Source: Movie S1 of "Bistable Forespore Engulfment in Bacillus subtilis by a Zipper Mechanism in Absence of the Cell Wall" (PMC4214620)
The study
Starved B. subtilis divides asymmetrically into a large mother cell and a small forespore; the mother-cell membrane then normally moves around the forespore (engulfment). The authors combine image analysis of membranes, simulations of a fluctuating membrane and time-lapse microscopy to study this process when the cell wall is enzymatically removed.

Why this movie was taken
It shows the osmotically protected condition, SMM buffer with 0.5 M sucrose; a separate movie omits the sucrose. Sporulating cells (strain PY79; the paper refers to this movie for wild type) were sampled 2 h 45 min after resuspension, and lysozyme, which degrades the cell wall, was added just before imaging. Red is FM 4-64, a dye staining membranes exposed to the medium. One panel, medial focal plane, several cells on a poly-L-lysine-treated coverslip at room temperature; one frame every 45 s for 1 h (81 frames). No clock or scale bar is visible in the frames supplied.

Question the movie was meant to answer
What happens to the shape and membranes of mother cells and forespores during lysozyme treatment in sucrose, and does it differ between cells?

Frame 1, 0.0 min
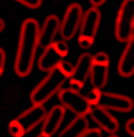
These starved *B. subtilis* cells are caught early in sporulation, when a polar septum has divided many of them into a large mother cell and a small forespore. FM 4-64 outlines every cell, and the septum stains brightest because two membranes, one from each cell, lie close together there. Normally the mother-cell membrane then migrates around the forespore until it encloses it. From other work, this involves peptidoglycan remodelling by SpoIIDMP and new wall synthesis, plus a zipper between SpoIIQ on the forespore and SpoIIIAH on the mother cell (PMC5158138).

Lysozyme will strip the wall, testing whether membranes and their adhesion proteins can move without it. Sucrose should offset the osmotic pressure that would otherwise swell or burst wall-less cells.

The walls still hold shape in most cells: they are rods, with forespores as end caps in line with their mother cells. Two septum-less cells already bulge into broad ovals, so their walls may be yielding from the start. About seven sporangia show a bright septum, at differing stages. One is nearly flat, several bow toward the mother cell, and two curve as deep cups around the forespore, so engulfment has probably begun in these. The outer forespore pole remains thinly stained, so none looks fully enclosed. Other rods show no septum and offer a comparison for wall loss alone.

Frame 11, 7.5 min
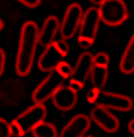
Lysozyme is now cutting through walls, cell by cell, and freed membranes take the shape set by tension and pressure. At least three cells without a visible septum have become round protoplasts. The central one went from oval to sphere in about three minutes, and these spheres stay intact, as expected in sucrose. Most sporangia are still rods, though the mother cell with the flattest septum now tapers and its septum has narrowed.

The engulfing membranes diverge. In one sporangium, the mother-cell membrane wraps rapidly around one flank of the forespore between about 2 and 5 min, turning a shallow septum into a hooked cup. Engulfment in walled sporangia takes about an hour (PMC5158138), so the wall may slow this movement, with SpoIIQ–SpoIIIAH binding probably pulling the membrane forward. In the two deepest cups the membrane instead retreats, one abruptly flattening between 3.8 and 5.2 min. Too few adhesive bonds to resist membrane tension could explain this, although tilting could exaggerate either change. Several other septa have moved little.

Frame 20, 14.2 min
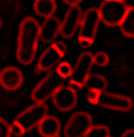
Without enough wall to hold them, sporangia now take opposite paths: engulfment or separation. In the sporangium with the hooked cup, the mother-cell membrane creeps around the rest of the forespore: by about 12 min the ring is nearly closed, with only a weaker stretch at the outer pole that is still filling at 14.2 min, where a neighbouring rod adds some signal. A second cup, at the end of a rod-shaped mother cell, does not advance steadily. It nearly closes over its forespore at 9.0–9.8 min, reopens by 10.5 min and is still an open cup at 14.2 min. An edge that slips back like this is probably not yet locked by enough SpoIIQ–SpoIIIAH bonds, although a brief tilt could look the same. Both mother cells remain rods, so full rounding is not needed for an advance. A ring in one focal plane does not prove membrane fission.

The flattest-septum sporangium does the reverse: as its mother cell rounds, the septum shrinks to a small contact, and the two cells come apart abruptly between 13.5 and 14.2 min. Its forespore survives as a small, thinly stained sphere, probably because too few bonds held the membranes together. Another mother cell narrows near 13.5 min with faint material at its pole, perhaps membrane escaping through a wall gap.

Cells without septa keep rounding, some within a frame or two, while the long rod gradually shortens and widens.

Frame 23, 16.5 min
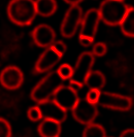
A second engulfment now nears full circle. The cup that had closed and reopened at the end of the rod-shaped mother cell extends around the forespore's outer pole again from about 15.0 min, and by 16.5 min a ring surrounds the forespore, still clearly weaker on its outer side than at the septum. A renewed advance fits adhesive bonds drawing the mother-cell membrane forward, although fusion and fission remain undetermined.

Wall loss also frees whole cells. The long rod leaves its place between 15.0 and 15.8 min, and a large oval, probably the same cell, appears just beyond one of its former poles and is spherical by 16.5 min. The sphere's volume roughly matches the rod's, as expected if sucrose limits swelling. An escape from a weakened wall would explain the jump, but so would loss of grip on the coverslip. Two more septum-less cells round up, one after shifting abruptly.

The sporangium near them shifts between 15.8 and 16.5 min: its mother cell shortens and its forespore rounds, brightest where it faces the mother cell, so this one is not clearly engulfed. The freed forespore drifts away intact, while other septa remain nearly flat.

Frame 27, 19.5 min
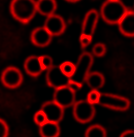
Rounding now spreads through the sporangia, and it does not by itself undo engulfment. The mother cell of the first fully ringed forespore goes from rod to near-sphere between about 17.2 and 18.8 min, yet its forespore stays brightly ringed against it. The second ringed forespore's outer side brightens to nearly match the rest of its ring, while its mother cell is still a rod. In the sporangium with the shortened mother cell, the forespore's outer membrane brightens between 17.2 and 18.8 min to about 1.4 times the membrane of an isolated protoplast. The mother-cell membrane may have advanced partway, but a sharper focus lifts the whole field at 18.8 min and contact with a neighbouring protoplast adds signal, so a third engulfment is not established.

The oblique flat-septum sporangium shortens gradually, then rounds and swings abruptly between 18.8 and 19.5 min. Its septum stays broad and curls slightly around the forespore, unlike the earlier pair that separated, so adhesion probably holds it without yet driving full advance.

Another forespore shrinks behind its thickened septum as its still rod-shaped mother cell narrows by about a quarter; faint membrane trails from the outer pole. Partial engulfment or loss of forespore volume could explain this. A septum-less rod also rounds and shifts abruptly after 18.8 min.

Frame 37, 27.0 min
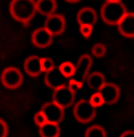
Mother-cell rounding now coincides with a further engulfment. In the sporangium whose small forespore sat behind a thickened septum, little changes until 21.8 min. By 23.2 min its mother cell is shortening and bright membrane runs down both forespore flanks to the outer pole; by 24.8 min the mother cell is spherical and the forespore strongly ringed. Other membranes dim at 23.2 min, so focus does not explain this gain, which favours engulfment over simple forespore shrinkage. A sphere needs less surface than a rod of equal volume, so rounding probably frees membrane that SpoIIQ–SpoIIIAH bonds can draw forward.

The second ringed sporangium rounds over the same minutes and keeps its ring, so its engulfment preceded rounding.

The round sporangium with the broad, flat septum remains joined but stalled, so rounding alone is not sufficient. In the remaining rod-shaped sporangium, the septum edges thicken and curl around the forespore, suggesting partial advance. The possible third engulfment seen earlier looks less likely: the forespore's outer side has slipped from about 1.4 to 1.2 times the membrane of an isolated protoplast and stays weaker than its inner side.

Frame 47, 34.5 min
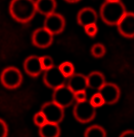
The last rod-shaped mother cell in the field now loses its shape, so every cell here is a spheroplast or protoplast. It keeps its rod form through about 30.0 min, when its forespore starts to shift, is a short oval that has swung around by 30.7 min, and is round by 32.2 min. Such a quick collapse after a long delay suggests that the remaining wall failed at a threshold rather than yielding gradually.

Its forespore stays attached, and the thick septal edges give way to more even membrane around it, including a fairly bright free flank. Membrane freed by rounding may have advanced, but neighbouring protoplasts press on other sides and add their own signal, so engulfment is not established.

The broad-septum sporangium tilts around 30.7 min, yet its forespore's outer side stays thinly stained, so it remains stalled. The three strongly ringed forespores hold their rings, one pivoting on its mother cell, which suggests that engulfment is stable without an intact wall. No protoplast visibly bursts, but spheres in the companion movie without sucrose stay intact too, so survival alone does not demonstrate sucrose protection.

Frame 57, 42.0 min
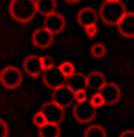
The sporangia have largely settled: membrane movement has nearly stopped, and the two main outcomes persist side by side. The three strongly ringed forespores stay attached to their spherical mother cells without unwrapping. The broad-septum forespore has barely advanced for over 20 min, its outer side still thinly stained beside a bright septum. More time without a wall therefore does not rescue a stalled cell, so the outcome was probably set around wall loss, perhaps by how many SpoIIQ–SpoIIIAH bonds had formed.

The ringed forespore of the isolated sporangium looks dimmer, with a more pointed outer pole. The dimming comes in a single step at 36.0 min, when haze also rises inside the other two rings, so a focus shift explains it better than retreat; a trapped membrane or wall remnant could explain the point. The two uncertain forespores stay unresolved: one remains weaker on its outer side, and the other is still pressed between neighbours.

Protoplasts keep nearly constant diameters and none bursts, as expected if sucrose balances osmotic pressure. Touching cells remain separate, showing that contact alone does not make their membranes fuse.

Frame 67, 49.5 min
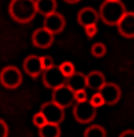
The system has reached a mechanical standstill: over these 7.5 minutes no forespore visibly gains or loses its wrapping, and no mother cell changes shape. The strongly ringed forespores keep their rings. The broad-septum forespore keeps its bright septum and thinly stained outer side, so both outcomes are stable on this timescale. The isolated sporangium's ring fades no further and its pointed outer pole persists, which again argues against slow unwrapping.

For the ringed cells, many SpoIIQ–SpoIIIAH bonds probably hold the membranes together against tension. For the stalled cell, adhesion may be too weak to pull more membrane forward, and a mother cell that is already spherical has little spare surface to give. The movie cannot separate these two limits.

The freed forespore remains a small intact sphere, and the protoplasts hold their size without visibly fusing. Wall-less spheres in the companion movie without sucrose slowly swell instead, so the constant size here fits osmotic balance by sucrose. The two forespores pressed against neighbours stay unresolved.

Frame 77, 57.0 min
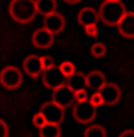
The wall-less sporangia remain at a standstill. The strongly ringed forespores keep their rings, the broad-septum forespore keeps its thinly stained outer side, and the freed forespore and protoplasts hold their size without bursting or visibly fusing.

The one small change is in the isolated sporangium. The pointed tip of its forespore shifts to one side of the outer pole between about 53 and 55 min and stays off-centre, while the membrane around the forespore looks unchanged. The forespore may have pivoted slightly, or the tip may be a loose membrane tag or wall remnant; neither implies unwrapping.

Nearly an hour in lysozyme thus leaves a mixed population: three forespores apparently wrapped, one stalled, one separated and two unresolved. Every mother cell rounded, so rounding alone does not decide the outcome. Engulfment stage and SpoIIQ–SpoIIIAH bond number at wall loss probably matter, but this membrane dye cannot test that or show whether the rings have undergone fission.

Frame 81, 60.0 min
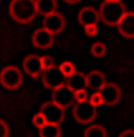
The population ends the hour at the same standstill. The three strongly ringed forespores keep their rings on round mother cells, the broad-septum forespore still has its thinly stained outer side, and the freed forespore and protoplasts stay intact.

The clearest change is in the isolated sporangium: the off-centre point on its forespore persists to 58.5 min, then is gone by 59.2 min, leaving a blunter outer pole at 60.0 min. The surrounding membrane stays bright, so the point was probably a loose tag or wall-bound remnant that detached, retracted or turned out of the focal plane, rather than the edge of an unwrapping membrane. The second ringed forespore dims slightly as haze rises inside it, which a small loss of focus explains without unwrapping.

In this sucrose-protected field, wall loss therefore rounds every mother cell but splits the forespores' fates. Several become wrapped within minutes, too fast to need much new wall synthesis, and this fits adhesion by SpoIIQ–SpoIIIAH. Other work reports that these two proteins can support completion of engulfment in protoplasts (PMC12720343), but a membrane dye alone cannot show that they act here.

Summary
In sporulating *B. subtilis*, the mother-cell membrane must move around the forespore while the wall constrains both cells. At 0 min most cells are rods, two septum-less cells already bulge, and seven sporangia show flat to cupped septa. Lysozyme then removes the wall's restraint cell by cell: the first septum-less cells round by 7.5 min, and the last mother cell by 32.2 min. The resulting spheres stay intact and keep nearly constant size in sucrose.

Three forespores gain a bright, complete-looking membrane ring. The first closes gradually, nearly complete by 12 min and bright all round by 18.8 min. The second nearly closes at 9.0–9.8 min, reopens by 10.5 min, then closes lastingly between 15 and about 19 min. The third rings between 21.8 and 24.8 min. The first two are largely ringed while their mother cells are still rods, the third rings as its mother cell rounds. One forespore detaches at 13.5–14.2 min, one stays joined behind a broad septum, and two remain unresolved. Little changes after about 35 min. From other work, SpoIIQ–SpoIIIAH binding can zip the two membranes together and mediates fast engulfment without a wall (PMC5158138), whereas walled sporangia take about an hour. Movement within minutes fits that mechanism, but this movie does not test it.

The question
Partly answered. Every mother cell changes from rod to sphere (0.0 versus 49.5 min), but forespore fates differ. At 16.5 min two forespores are largely ringed, one still weaker on its outer side, and another is a free sphere. At 27.0 min the isolated sporangium is also ringed, while the broad-septum forespore keeps a thinly stained outer side. These states last to 60.0 min. Membranes can therefore advance around the forespore without an intact wall, slip back, stall, or lose contact; rounding alone does not set the outcome.

In the companion movie without sucrose, four sporangia all end as a round mother cell joined to a forespore by a small bright patch, including two whose membranes begin as near-complete rings and retract. Its spheres do not burst either, but most swell by about 8–11% in diameter between 18 and 60 min. Sucrose thus goes with membrane advance and constant size rather than simple survival, perhaps because swelling raises membrane tension against adhesion.

One focal plane and a membrane dye cannot show complete three-dimensional wrapping or membrane fission. The cause of the differences, the exact moment of wall loss in each cell, and population frequencies remain open.

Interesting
First, starting cup depth does not simply predict fate. A shallow septum makes the first lasting ring, the two deepest cups initially retreat, and only one of them clearly recovers, after closing and reopening once. Adhesion or remaining wall may matter more than starting depth. Confidence is moderate, given seven sporangia and possible tilt. Three-dimensional imaging with fluorescent SpoIIQ and SpoIIIAH, plus mutants, could test this. In walled cells direct binding of the two proteins was recently found dispensable for sporulation (PMC12720343), so variants that separate binding from other roles would be informative.

Second, sporangia seem to stay rods longer than septum-less cells: at 16.5 min most remaining rods carry a septum. Sporulation may alter wall chemistry or lysozyme sensitivity, or forespore attachment may slow escape. Confidence is low to moderate. Rounding times in many cells, with a wall label and a mutant blocked before septation, would help.

Third, the detached forespore stays an intact sphere for over 45 min. Its septal membranes were probably already separated or resealed on detachment; SpoIIIE complexes in both cells are known to maintain septal membrane fission while DNA is pumped through (PMC4423119). Confidence is high for survival as a closed sphere, low for the mechanism. A forespore-expressed GFP, a DNA stain and SpoIIIE mutants could reveal leakage or a trapped chromosome.

